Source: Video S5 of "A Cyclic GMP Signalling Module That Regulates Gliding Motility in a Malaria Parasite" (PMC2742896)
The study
Ookinetes are the motile stage that forms from the zygote in the mosquito blood meal. The authors delete genes for enzymes that make or break down the signalling molecule cGMP, or add an inhibitor of the cGMP-dependent kinase PKG, and examine ookinete shape and movement in culture.

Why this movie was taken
It is one of three example movies of the pdeδ mutant, which lacks the cyclic nucleotide phosphodiesterase PDEδ. The three show cells classed as normal, stumpy or round; this one shows the round class. Ookinetes from in vitro culture (15–22 h for the related measurements) were mixed with an equal volume of Matrigel, a gel of mouse extracellular matrix, and left to set on a slide. Single panel, differential interference contrast (grey, no fluorescent marker), 63× objective, one frame every 5 s for about 10 min. Printed clock runs from 00:00:00 to 00:09:54 (h:min:s). Scale bar 10 µm. The other objects in the field are not identified.

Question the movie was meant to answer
Does a round pdeδ ookinete move in the gel, and if so, in what way and how much?

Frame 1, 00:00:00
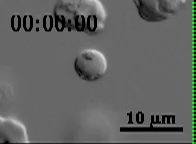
The cell near the centre is a *P. berghei* ookinete lacking PDEδ. An ookinete normally grows out of the round zygote into a crescent about 10 µm long, shaped by a pellicle of plasma membrane, flattened inner membrane sacs and microtubules that run back from the apical end. From other work, it glides by secreting adhesins such as CTRP from apical micronemes, and myosin A, anchored in the inner membrane complex, drives actin and the attached adhesins rearward, so the parasite corkscrews forward through the gel. cGMP activates PKG, which supports gliding partly by promoting calcium signalling. PDEδ degrades cGMP, so its loss should leave cGMP raised or poorly timed. The test is whether a cell without the crescent shape can still turn this motor into movement.

At the start, this parasite is a smooth sphere roughly 5 µm across, with no protrusion or tapered apex, so the elongated body axis is missing. It is still internally asymmetric: a small dark depression or inclusion lies just inside one edge, possibly an apical structure or a vacuole, and granules, probably haemozoin pigment, cluster near the opposite edge. These features can serve as landmarks for rotation. One frame cannot show whether the motor is active, or distinguish failed elongation from later rounding up.

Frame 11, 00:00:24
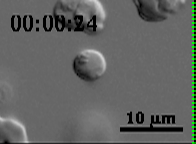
The round parasite is probably turning in place: the dark inclusion travels about 1 µm, sweeping some 35–40° counterclockwise around the cell centre in 24 s. It advances in one direction throughout, while the body stays spherical and its centre shifts only about 0.2 µm. The granules at the opposite side fade or shift, small granules appear near other parts of the rim, and from 00:00:19 a faint haze spreads just beyond the rim near the old granule cluster, as if some part of the cell were rising toward the focal plane there. The rotation axis is therefore probably tilted and carries material in and out of focus.

My guess is that the gliding motor is working. Myosin pulling on adhesins gripping the gel would give torque, but without a long axis the force yields spin and little forward travel. Two alternatives remain. Cytoplasmic streaming could move the inclusion, although the changes on opposite sides favour whole-cell rotation. Thermal rotation could also turn so small a sphere this far in a watery pocket, though less in set gel. Continued turning in the same direction would argue for the motor.

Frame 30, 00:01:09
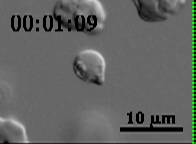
The parasite keeps turning, and the rotation now seems to reveal a pointed pole that had faced out of the focal plane. The faint haze under the lower rim becomes a blurred nub by about 00:00:29, swings some 25° counterclockwise and sharpens into a cone reaching about 1 µm beyond the round body. The inclusion turns the same way, by roughly 40°, while the body stays almost in place. This shared direction strengthens the case for whole-cell rotation by the gliding motor over streaming or thermal drift.

My first note was probably wrong that this cell lacks a tapered end. The cone is probably the apical end, where outgrowth from the zygote begins, so the cell is polarised although round. Its shape could mean elongation stalled early, as in a retort, or that a longer cell has rounded up around its apex. Other work favours the second for this mutant, whose ookinetes gradually become spherical (PMC3484397). Growth of a new tip within 45 s is another alternative, but its gradual focusing and sideways sweep favour rotation into view.

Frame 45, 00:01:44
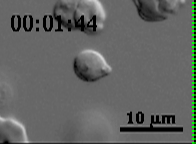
The parasite keeps spinning in place, consistent with sustained motor drive. Its pointed pole sweeps another 50° or so counterclockwise in 35 s without a reversal, but unevenly in projection: roughly 35–40° in the first 15 s, then well under 1° per second. The body hardly shifts. Summed with the earlier turning, this persistence makes thermal rotation a poor explanation. The cone still reaches about 1 µm beyond the body, which weakens the idea of a tip growing out.

The granules opposite turn the same way at first, then blur out by about 00:01:40, leaving a dark spot nearer the cell middle. The cell is therefore probably also rolling out of the plane as a whole, and this roll, more than a change in drive, could explain why the sideways sweep slows.

In other work, a normal ookinete advances apex first while turning about its long axis. Here the presumed apex swings sideways instead. My guess is that adhesin traction acts off-centre on the rounded surface, so it generates torque but little net thrust. The movie cannot show the adhesion sites directly.

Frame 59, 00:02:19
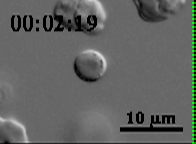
The parasite keeps rotating, and its pointed pole now rolls out of the focal plane. The cone swings only another 15–20° counterclockwise, then blurs while still reaching about 1 µm beyond the body, and is gone by 00:02:19. A retracting tip should shorten while staying sharp, so rotation explains this better, though brief shortening out of focus cannot be excluded.

The rest of the cell turns with it: the dark inclusion drifts from the far side toward the cell middle, and a row of granules comes into focus along the rim where the cone was. The body stays in place, so there is still almost no net travel.

The cell again looks like the smooth sphere seen at the start, which supports the idea that the pole was simply hidden then. "Round" here therefore probably means a polarised cell with a round body, whether it never elongated or lost its length later. If rotation continues, the cone should return at a similar length.

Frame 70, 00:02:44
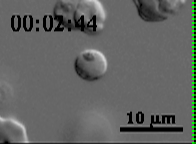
The parasite keeps turning as a whole without a visible pause, and its roll now brings a dark inclusion back into the focal plane. The inclusion begins as a diffuse shadow near the cell middle, sharpens by about 00:02:34, then sweeps roughly 20–25° counterclockwise in the next 10 s. Meanwhile the granules along one rim blur out and others appear along the roughly opposite rim, while the body shifts only about 0.1 µm. The motor, if it is the driver, therefore still yields spin and almost no travel.

The apparent sweep is about 2° per second, faster than the cone's, but a structure close to the projected centre exaggerates the angle, so I would not infer stronger drive.

In focus, the inclusion is a grainy patch about 1 µm wide, perhaps a vacuole with clustered haemozoin. It is probably the original landmark, although the hidden cone seen end-on could look similar. The cone has not returned in profile, so my prediction about its length remains untested.

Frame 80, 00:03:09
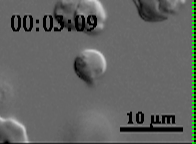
The parasite has now probably completed a first full turn, because its pointed pole rolls back into view where it first emerged. The cone is hidden until about 00:02:59, shows at the lower rim by 00:03:04, and five seconds later reaches nearly 1 µm beyond the body, still blurred. This return at a similar length supports my prediction: a permanent pole carried around by rotation, not a tip repeatedly growing and retracting.

The dark inclusion meanwhile sweeps about 65° counterclockwise, and the body moves little. Inclusion and cone are now visible together, so the inclusion cannot be the cone seen end-on.

The two appearances lie about 150 s apart, or roughly 2.4° per second, so my earlier "slightly over 1°" probably underestimated a tilted rotation. The equatorial surface would move at about 6 µm per minute, similar to gliding speeds reported for normal ookinetes. The motor is therefore probably running near normal speed, with its output going into spin.

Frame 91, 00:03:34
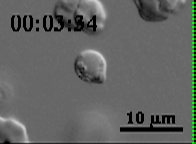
The parasite keeps spinning in the same direction, but unevenly. Its pointed pole hardly moves until 00:03:19, then comes into sharp focus and swings about 30–35° counterclockwise in the next 15 s, close to the 2.4° per second estimated for the full turn. The inclusion's granular patch on the opposite flank also shifts counterclockwise, and the body stays in place, so the whole cell is still turning with almost no travel.

The early lull could be a brief stall in traction, for example if adhesins release from the gel slowly. It could also be a roll toward the focal plane that shows little sideways sweep; the later sharpening favours this but does not settle it.

In focus, the cone again reaches about 1 µm beyond the body, which supports a permanent, fixed-length pole. Dark granules now line the flank up to the cone's base. If they are haemozoin, as I guess, some of the cell's contents lie near the presumed apex, though this view cannot show whether they moved there.

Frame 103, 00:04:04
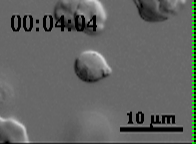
The parasite keeps spinning in place, with its projected speed varying within the turn. Its pointed pole swings some 45° counterclockwise in 30 s, fastest in the first 5 s and about 1–1.5° per second after that. The body centre barely moves, so torque still produces no useful travel.

The granular patch on the opposite flank meanwhile stops its counterclockwise sweep, shifts inward toward the cell middle and blurs, while a small granule appears at the opposite rim. A cell rolling about a tilted axis would carry its contents through depth in this way, so the slower sideways sweep of the cone probably comes mainly from viewing geometry. The cone's projected length stays near 1 µm, so it remains close to the focal plane throughout. A change in traction, as adhesins grip and release the gel, could contribute but is not needed.

By 00:04:04 the pole ends in a small knob set off by a dark notch at its base. That suggests a distinct apical structure on the round body, though its internal make-up is not resolved.

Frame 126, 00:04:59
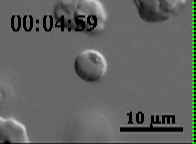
The parasite completes a second pass through its rotation, rolling its pointed pole out of the focal plane while staying in place. The cone swings only about 10° further counterclockwise by 00:04:14, then blurs and is gone by 00:04:59. Meanwhile the granular inclusion travels from the opposite flank across the cell's middle to just inside the far rim, about 3 µm in projection. A rigid body rolling about a tilted axis would carry the two structures this way; a retracting tip would not explain the inclusion's path.

The inclusion keeps moving while the cone's sideways sweep stops and even drifts slightly back. Lulls in the cone's swing can therefore come from viewing geometry, which weakens my suggestion that traction was failing.

The cone's previous disappearance was about 155–160 s earlier, close to the 150 s between its appearances. Such regularity suggests steady drive, probably from the gliding motor, yet the body centre shifts only about 0.1 µm.

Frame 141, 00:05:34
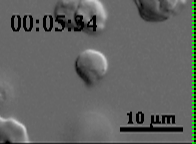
The parasite has now probably finished a second full turn, and its pointed pole returns along the out-of-focus side of the cell. A faint haze beyond the lower rim is already present by about 00:05:09, becomes a blurred nub by 00:05:24, and by 00:05:34 reaches roughly 0.8 µm beyond the body. It re-emerges where it did before, 135–140 s after its last return. The earlier gap was about 150 s, so the spin is holding its rate, around 2.5° per second, with no sign of running down. Sustained drive from the gliding motor explains this better than thermal turning.

While blurred, the haze and then the cone drift some 20° clockwise. This need not be a reversal: on a tilted axis, a pole carried counterclockwise in front must come back the other way behind. The granular inclusion blurs from about 00:05:04 and drifts slowly counterclockwise from the far rim, probably crossing the opposite face of the parasite at the same time. At this stage of the last turn the inclusion was clearer and no returning haze was visible, so the axis may have tipped. The body centre shifts only about 0.1 µm.

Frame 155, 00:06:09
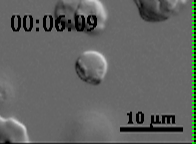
The parasite enters a third turn in the same rotational direction, again without travelling. Its pointed pole barely moves sideways at first, drifting slightly clockwise as it comes into focus by 00:05:44. It then swings about 30° counterclockwise by 00:06:09, fastest between 00:05:54 and 00:06:04. The same lull before the swing came about 145 s earlier, so it probably belongs to the tilted rotation and is not a random loss of grip, which further weakens my stalled-traction idea. The body centre shifts only about 0.2 µm.

From 00:06:04, granules sharpen along the flank behind the cone and near the opposite rim, much as on the last pass, as expected if the contents are carried round with the cell.

The cone becomes blunter, its reach falling from about 0.9 to 0.6 µm while its edge stays fairly sharp. A tilt of about 20° could explain this, but so could slight bending or shortening of the apex; it stayed longer at this stage last turn, so the axis may be wandering.

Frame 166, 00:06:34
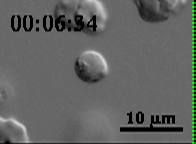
The parasite keeps turning in place, but its pointed pole now rolls briefly out of profile. The cone flattens from a blunt point until, by about 00:06:19–00:06:24, almost nothing stands above the round rim. By 00:06:34 a slight corner about 0.2 µm proud shows further round the rim, some 60° counterclockwise of the pole's position 25 s earlier. A small granule comes into focus at the opposite rim by 00:06:19, as it did at this stage of the last turn.

The granular inclusion changes texture and creeps some 30–40° clockwise along its flank, against the cone. If the spin axis lies close to the image plane, structures at opposite ends of it will seem to turn in opposite senses as one face of the cell rolls past, so this need not mean that the contents move independently.

Last turn the cone still stood about 1 µm proud at this stage. A drifting axis, now tipping the pole some 40° out of plane, is my preferred explanation; a round cell has no long axis to hold its spin to one path. Real shortening or bending of the apex remains possible, because the cone shrank without the strong blurring of earlier disappearances. Its return at full length would exclude lasting retraction. The body centre barely moves, so there is still no useful travel.

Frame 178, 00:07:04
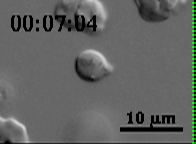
The parasite swings its pointed pole back into profile, so the shrinking seen by 00:06:34 was no lasting retraction. The cone's reach rises from about 0.2 to 0.9 µm by 00:06:54, then holds near 1 µm, its earlier length. Meanwhile it sweeps only 10–15° counterclockwise, almost none of it after 00:06:54, and begins to blur at 00:07:04.

The granular inclusion moves about 1 µm from its flank toward the cell middle and loses focus, as it did before the cone's last disappearance. This supports rotation of the whole body on a wobbling axis. However, the cone shortened and returned with its edge fairly sharp, so reversible bending or extension of a flexible apex could contribute.

The apical knob and dark notch reappear about 170 s after they were last seen, rather than the 145 s of other landmarks, so the rhythm is loose. The body centre shifts only 0.1–0.2 µm: the motor, if it drives this, still produces turning without travel.

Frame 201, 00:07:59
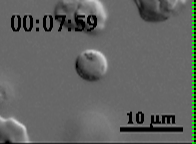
The parasite keeps spinning and rolls its pointed pole out of the focal plane for a third time, still without travelling. The cone barely sweeps sideways and turns to haze by 00:07:24 while still standing about 0.5–0.8 µm proud. It is gone by 00:07:39, about 160 s after the same stage last turn and close to the earlier gap. Blurring before shortening again fits rotation better than retraction; apical bending is not needed here.

The granular inclusion meanwhile comes into focus, shifting toward the cone's flank, then sweeps about 45° counterclockwise just inside the rim between 00:07:39 and 00:07:59. Small granules near the cone's former position turn about 20° the same way in the last 10 s. Both move at roughly 2° per second, as a rigidly turning body would carry them.

Drive therefore shows no sign of fading after nearly 8 min, which favours an active gliding motor. The body centre shifts only about 0.1 µm, so torque still yields no useful thrust.

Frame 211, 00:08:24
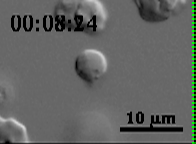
The parasite has now probably completed a third full turn: its pointed pole rolls back into profile at the same part of the rim, still without travelling. The cone is absent at 00:08:14, at most a faint haze at 00:08:19, and stands about 0.8 µm proud but blurred by 00:08:24. This return at a similar length again fits a permanent pole carried round by the body.

The granular inclusion sweeps another 20–25° counterclockwise just inside the rim by 00:08:14, then blurs and is gone by 00:08:19, so it is probably rolling out in depth as the cone rolls in. Small granules just ahead of the cone shift roughly 15–20° counterclockwise, keeping the usual direction.

This return took about 170–175 s, against 150 and 140 s before, so my last note's claim of no fading was too firm. Weaker traction or motor drive could slow the spin, but the drifting axis could equally delay the cone's appearance; the inclusion, still moving at about 1.5° per second, gives no sign of a stop. The body centre shifts 0.1 µm at most.

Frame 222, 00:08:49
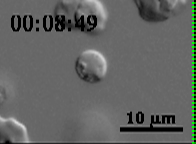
The parasite keeps turning, but its rotation axis has probably tipped further, carrying the pointed pole through the focal plane and out of profile within one short pass. The cone sharpens at 00:08:34, with its knob standing about 1 µm proud, then shrinks to a slight corner by 00:08:44 and is gone by 00:08:49. It sweeps only some 15–20° counterclockwise, so most of the motion is in depth. On the first two passes it stayed in profile for well over a minute, and on the third for about 50 s before it dipped, so the stay is shortening from turn to turn.

The cone shortens while its edge stays fairly sharp, so real retraction or bending of the apex is possible. However, granules come into focus along the whole flank and a dark patch takes the cone's place at the rim, which favours the whole body rolling.

Hiding a pole this long needs a tilt of about 45°, or roughly 3° per second after 00:08:34. My suggestion that the drive might be slowing therefore looks weaker. The body centre shifts only about 0.1 µm, so there is still no travel.

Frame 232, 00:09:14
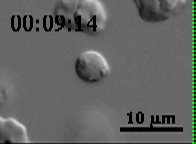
The parasite keeps turning in place and brings its pointed pole back into profile, so the loss I described at 00:08:49 was temporary. A slight corner shows at the rim by 00:08:59 and grows in place, with almost no sideways sweep, into a cone some 0.5 µm proud with a dark notch at its base by 00:09:14. A similar dip and recovery happened around 00:06:34, roughly 150 s earlier, and was absent on the first two passes. Recurring one turn later but deeper, it looks like a spin axis that tilts steadily, not like random wandering.

The inclusion sharpens into a ring about 1 µm across by 00:09:04, which fits a vacuole, then blurs. It creeps some 20–30° clockwise along its flank, as it did at this stage of the last turn, so the cell is probably rolling mostly in depth about an axis near the image plane. Because the cone shrinks and regrows fairly sharply, rhythmic bending of a flexible apex could contribute.

The body centre shifts under 0.1 µm: turning persists beyond 9 min, still without useful thrust.

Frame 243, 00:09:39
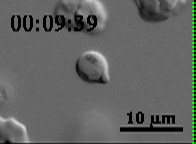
The parasite now sweeps its pointed pole clockwise in sharp focus, yet it is probably still spinning the same way. After 00:09:19 the cone moves about 35° clockwise in 20 s, at 1.5–2° per second, while the granular inclusion on the opposite side moves roughly 50° the same way, so the whole cell is turning.

This need not be a reversal. At the same stage of the last two turns, from about 00:04:14 and 00:06:54, the inclusion already crossed toward the same flank, through the cell middle and then clockwise above it, while the cone blurred and drifted slightly back. A tilted spin carries each landmark one way across the near face and the other way across the far face, and the inclusion is passing on schedule, about 150 s after its last crossing. What is new is that the cone stays in focus on its clockwise leg, as expected if the spin axis has tipped into or just past the image plane. Traction shifting to new adhesion sites could also have changed the torque, but the regular timing does not require it.

The cone stands about 1.2 µm proud and sharply focused, close to its greatest earlier reach, so there is no sign of growth. The body centre shifts only about 0.1 µm, so there is still no travel.

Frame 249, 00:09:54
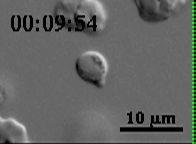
The parasite ends the movie still on its clockwise leg in projection. Its pointed pole sweeps another 20° or so in 15 s, fastest between 00:09:44 and 00:09:49, while the granular inclusion moves roughly 40–50° the same way. Granules sharpen along the flank between them as the cone tip softens, so the cell is also rolling in depth. The pole still stands about 1 µm proud and the body centre shifts by 0.1 µm at most. One uninterrupted spin about a tilted, slowly drifting axis can account for this as well as for the earlier counterclockwise legs; a late change in torque is possible but not needed.

For the question asked, this round pdeδ ookinete moves, but by spinning: nearly four turns and no directed travel. My reading is that polarity and a working gliding motor survive, while the lost long axis leaves torque without thrust. Other work also describes round pdeδ ookinetes as rotating with little or no forward movement, whereas spherical rab11a mutant ookinetes in Matrigel stay still (PMC7255598), so roundness alone does not make a cell spin. Raised cGMP could underlie the shape defect, but the movie measures neither cGMP nor motor activity, and without a motor-inhibited control, passive turning is unlikely but not excluded.

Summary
A normal ookinete is an apically pointed crescent. From other work, myosin A in its pellicle pulls actin-linked adhesins such as CTRP rearward, and PKG, activated by cGMP, supports this gliding. This parasite lacks PDEδ, which breaks down cGMP, and its body stays a sphere about 5 µm across. It looks smooth at 00:00:00, but from about 00:00:29 it turns a pointed pole into view, about 1 µm long and probably the apex. It then carries this pole and a granular inclusion round together. The pole re-emerges at about 00:03:04, 00:05:24 and 00:08:24, turns of roughly 140–175 s each, so the cell completes nearly four turns by the end. The spin axis tilts gradually toward the image plane. The inclusion circles counterclockwise in the first turn but later swings back clockwise across one side of the cell; the pole dips out of profile near 00:06:19 and 00:08:49, then sweeps clockwise in focus after about 00:09:19. One continuous spin about a tilting axis accounts for both senses. The body centre never strays more than about 0.4 µm and ends about 0.3 µm from its start. My reading is that the gliding motor works, but a round body turns its pull into torque with little thrust.

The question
Yes, this round ookinete moves: it rotates nearly in place throughout, at about 2–2.5° per second, and makes no directed travel. The movie answers whether and how it moves clearly for this cell, and how much only partly. Turning shows in the shared sweep of pole and inclusion (00:00:29–00:01:44, 00:09:19–00:09:54) and in the inclusion's similar position at 00:00:00, 00:02:44 and 00:07:59. The lack of travel shows when first and last frames are compared, while neighbouring cells stay still. In the companion movies the pdeδ cells classed as normal and stumpy end roughly 60 and 30 µm from their start in the same time. A single focal plane leaves the turn count and true speed inferred. One cell cannot represent the class, and without a motor-inhibited round cell the movie shows neither cause nor the role of cGMP.

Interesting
1. The "round" cell has a pointed pole that is hidden for part of each turn, so scoring still images could misclassify such cells. The pole may be a retained apex: other work reports that pdeδ ookinetes gradually become spherical (PMC3484397) and that the round cells form apical organelles but an incomplete inner membrane complex (PMC7255598). Elongation that stalled early would look the same here. I am confident of the pole, less so that it is apical. Apical and inner-membrane-complex markers with z-stacks, and following cells from zygote onward, would test both.

2. The cell keeps turning for ten minutes without travelling. At 2–2.5° per second its surface would move about 6 µm per minute, near average ookinete speeds of 6–7 µm per minute reported in Matrigel, although faster sampling gave about 10 (PMC4286792). Shape may therefore limit travel more than motor output. Passive turning is unlikely: even in water, thermal motion would turn such a sphere by only about half a turn in ten minutes, and spherical rab11a mutant ookinetes in Matrigel were immobile, though few were examined (PMC7255598). Actin or PKG inhibitors, or loss of CTRP, should stop an active spin; dead cells would control for passive turning.

3. The spin axis drifts, apparently in one direction. A rounded cell may lack a fixed traction axis, or adhesion sites may shift slowly over its surface; the pole's fairly sharp shortening also leaves bending possible. The late clockwise sweep is clear, but it is probably the return leg of the same spin, not a reversal. Fast three-dimensional tracking with surface beads would separate these.

